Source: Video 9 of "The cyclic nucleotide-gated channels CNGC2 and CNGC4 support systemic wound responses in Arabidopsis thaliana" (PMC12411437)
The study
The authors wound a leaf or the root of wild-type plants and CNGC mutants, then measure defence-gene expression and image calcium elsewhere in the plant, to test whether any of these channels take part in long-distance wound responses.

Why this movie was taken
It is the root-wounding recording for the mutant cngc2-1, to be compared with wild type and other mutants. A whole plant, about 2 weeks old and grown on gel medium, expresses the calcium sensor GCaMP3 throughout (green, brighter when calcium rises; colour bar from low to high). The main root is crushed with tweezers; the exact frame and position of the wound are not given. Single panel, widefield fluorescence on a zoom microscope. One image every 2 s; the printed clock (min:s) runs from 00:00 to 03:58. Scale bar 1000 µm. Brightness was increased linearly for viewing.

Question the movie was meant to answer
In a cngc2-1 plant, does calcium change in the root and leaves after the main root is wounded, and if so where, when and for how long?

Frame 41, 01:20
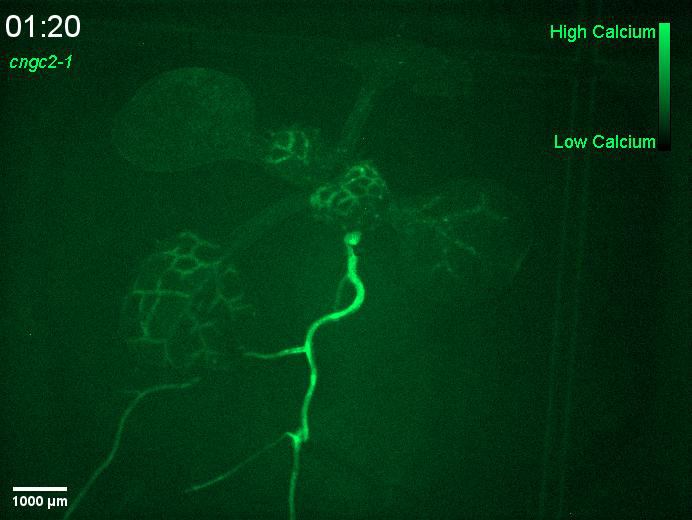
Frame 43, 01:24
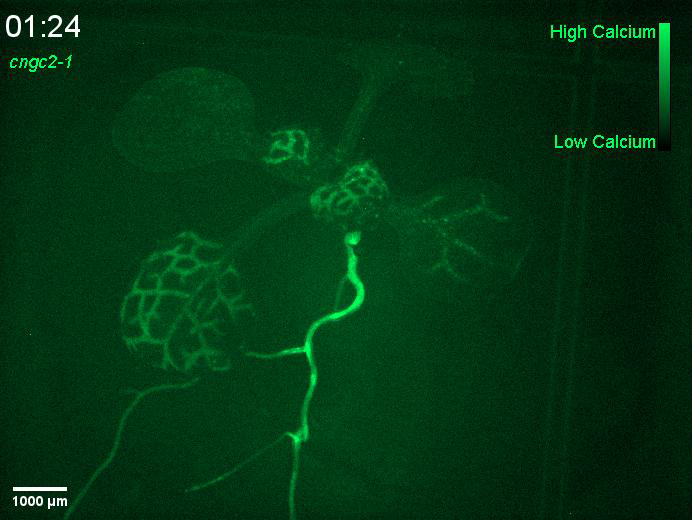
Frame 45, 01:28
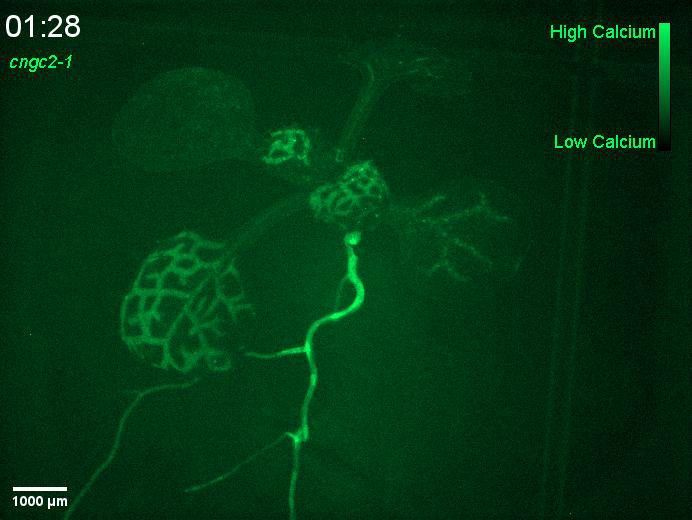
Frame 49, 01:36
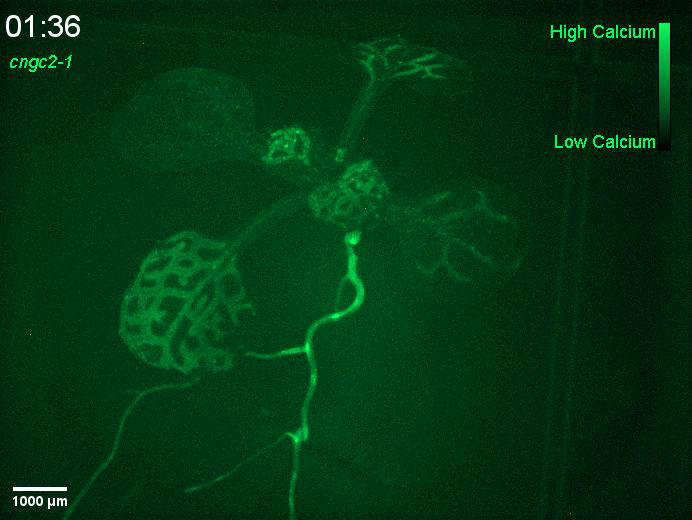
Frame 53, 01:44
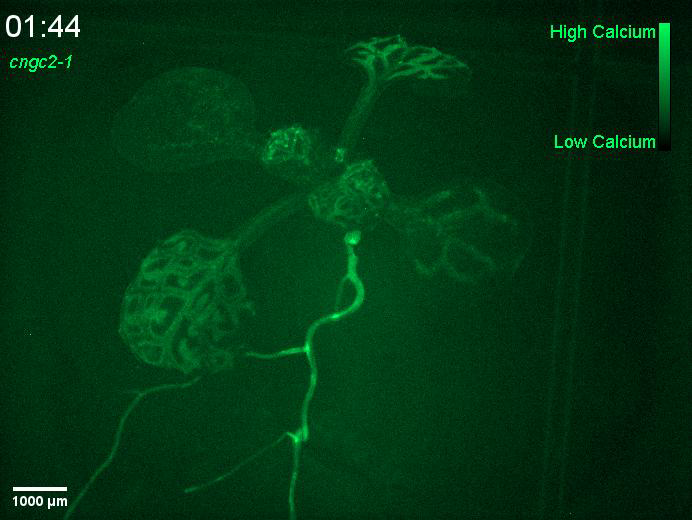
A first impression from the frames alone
Two similar, opposite leaves respond very differently to the same root wound. If these are the two cotyledons, they have the same age and similar vein plans. Yet the right one shows clear branches by 01:18, while the left shows no branched network at any time, only specks and one line from about 01:40 that still rise at the end. The summary groups the two as slow. The difference between them argues against organ age or type as the whole explanation. Established knowledge: Arabidopsis roots have two xylem poles and shoot vasculature is sectored. Inference: the crush may have disturbed one pole or sector more, or the left petiole may be partly blocked or hydraulically isolated.

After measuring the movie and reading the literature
Two opposite seed leaves answer root wound unequally
In one cngc2-1 seedling, a single crush of the root raised calcium in the veins of one presumed seed leaf about 26 seconds before the opposite one, which showed only vein fragments and then a slow diffuse glow; smaller delays appear between presumed pairs in three other movies, and the cause was not tested.

No test of cause was possible: the movies contain no numbered leaves, sided root cuts, xylem dye or second cngc2-1 plant. What follows is one plant, with three others for comparison.

When an Arabidopsis root is crushed, calcium rises along the root, then in leaf veins, then beside them. In this cngc2-1 plant two rounded, opposite leaves, probably the cotyledons, did not respond alike. The root was crushed at about 01:00. Vein pixels of the right leaf rose by 01:14, those of the left only at 01:40, 26 s later; whole-leaf pixel onsets give 29-38 s. The right leaf built branches that closed into loops. The left first showed three short strands fanning from its petiole, then a diffuse cloud still brightening at the end. So the first reader was right about inequality but wrong that no branching ever appears. The left response is late and patchy but not much smaller: its mean gain over the level just after the wound was 6.3 grey levels against 7.4. The same selection in empty background rose under 2 levels, against 11 in the left leaf.

Lags also occur between presumed pairs in 3 of 3 scorable other movies: 10-16 s in cngc4-1, 8-10 s in cngc19-1, 14-20 s in cngc20. In wild type no pair could be identified. This lag is the largest of four, and gives no reason to blame the missing channel.

Some results go against a simple reading of random variation. The earlier leaf lay on the right of the image in 4 of 4 movies, which handling, mounting or tilt could produce. Here the right leaf was nudged 2.5 pixels, the left not. Tilted leaves elsewhere also show specks without a clear net, so view may explain part of the left pattern, though hardly its delay.

If these are cotyledons, age alone does not set the response. What does is untested: uneven vascular delivery fits published bulk-flow evidence (model), while injury to one xylem pole, a poor petiole or handling remain open.

The paper prints this plant in Figure 4A, says all leaves respond and pools old leaves, whose start times scatter widely. Figures 6, S8, S9 and S10 contain no paired comparison, and my searches found none. The nearest known result is the paper's own same-side versus opposite-side inequality after leaf wounding. This is a real but modest new case of leaf-to-leaf variability.

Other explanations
Rivals overlap, so figures do not sum to 1.
1. View geometry or depth hides the left veins (about 45% for part of the PATTERN; about 10% for the TIMING). For: tilted presumed cotyledons in Videos 6 and 10 also show streaks and specks. Against: left surface in focus; strands appear later at the same focus.
2. Handling or side bias (about 20%). For: right-hand leaf earlier in 4 of 4 movies; in this movie the tweezer shadow lies at lower right and the right leaf moved 2.5 px, the left did not. Against: right signal starts in veins and spreads outward, as in other leaves.
3. Crush hit one xylem pole or vascular sector harder (about 15%). For: Arabidopsis root is two-poled (abstract); leaf-to-leaf signals are sectored. Against: every other leaf in view responds; no sided wound or tracing.
4. Left petiole blocked, damaged, isolated, or cotyledon ageing (about 20%). For: late, slow, diffuse spread. Against: no visible injury; signal does arrive.
5. Not a cotyledon pair (about 15%). For: no leaf numbers. Against: opposite, similar size, smooth rounded outline, looped veins on the right.
6. Drift, bleaching or display artefact (under 3%): background flat after the wound, null picks small.

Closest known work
Nearest opened: PMC12411437 (source): same movie and figure; same side versus opposite side inequality (n+5/n+4) is described after LEAF wounding, and old-leaf timing spread after root wounding, but old leaves are pooled. Left as new: the within-plant lag between two presumed cotyledons after one ROOT wound.
PMC9586480 (opened by keyword passages): cotyledon vascular calcium waves match bulk flow of a tracer; wounds cotyledons or stem, no two-cotyledon comparison after root wounding in passages seen.
PMC12054841 (opened by keyword passages): hydromechanical model of xylem-carried wound signals; no cotyledon pair in passages seen.
Abstract only: PMC6218591 (jasmonate in individual rosette leaves after wounding), PMC6451317 (diarch root pattern from two cotyledons), PMC13614382 (wound signals between lateral roots).

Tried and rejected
Raw leaf means: confounded by falling background; replaced by background-subtracted and vein-minus-leaf traces. Surface defocus of the left leaf: not supported. 'Left leaf never branches': rejected by averaged maps. 'Left leaf much weaker overall': not supported, gain 6.3 versus 7.4 over frames 33-36, although fewer pixels respond. Specific to cngc2-1: not supported, 3 of 3 scorable other movies show lags. First hand-drawn regions could include neighbours or roots, so lags were remeasured in trimmed regions; the 10-24 s first estimate became 8-20 s. Side bias: found, 4 of 4, unresolved. Video 2: no pair identifiable. Video 7: wrong wound site.

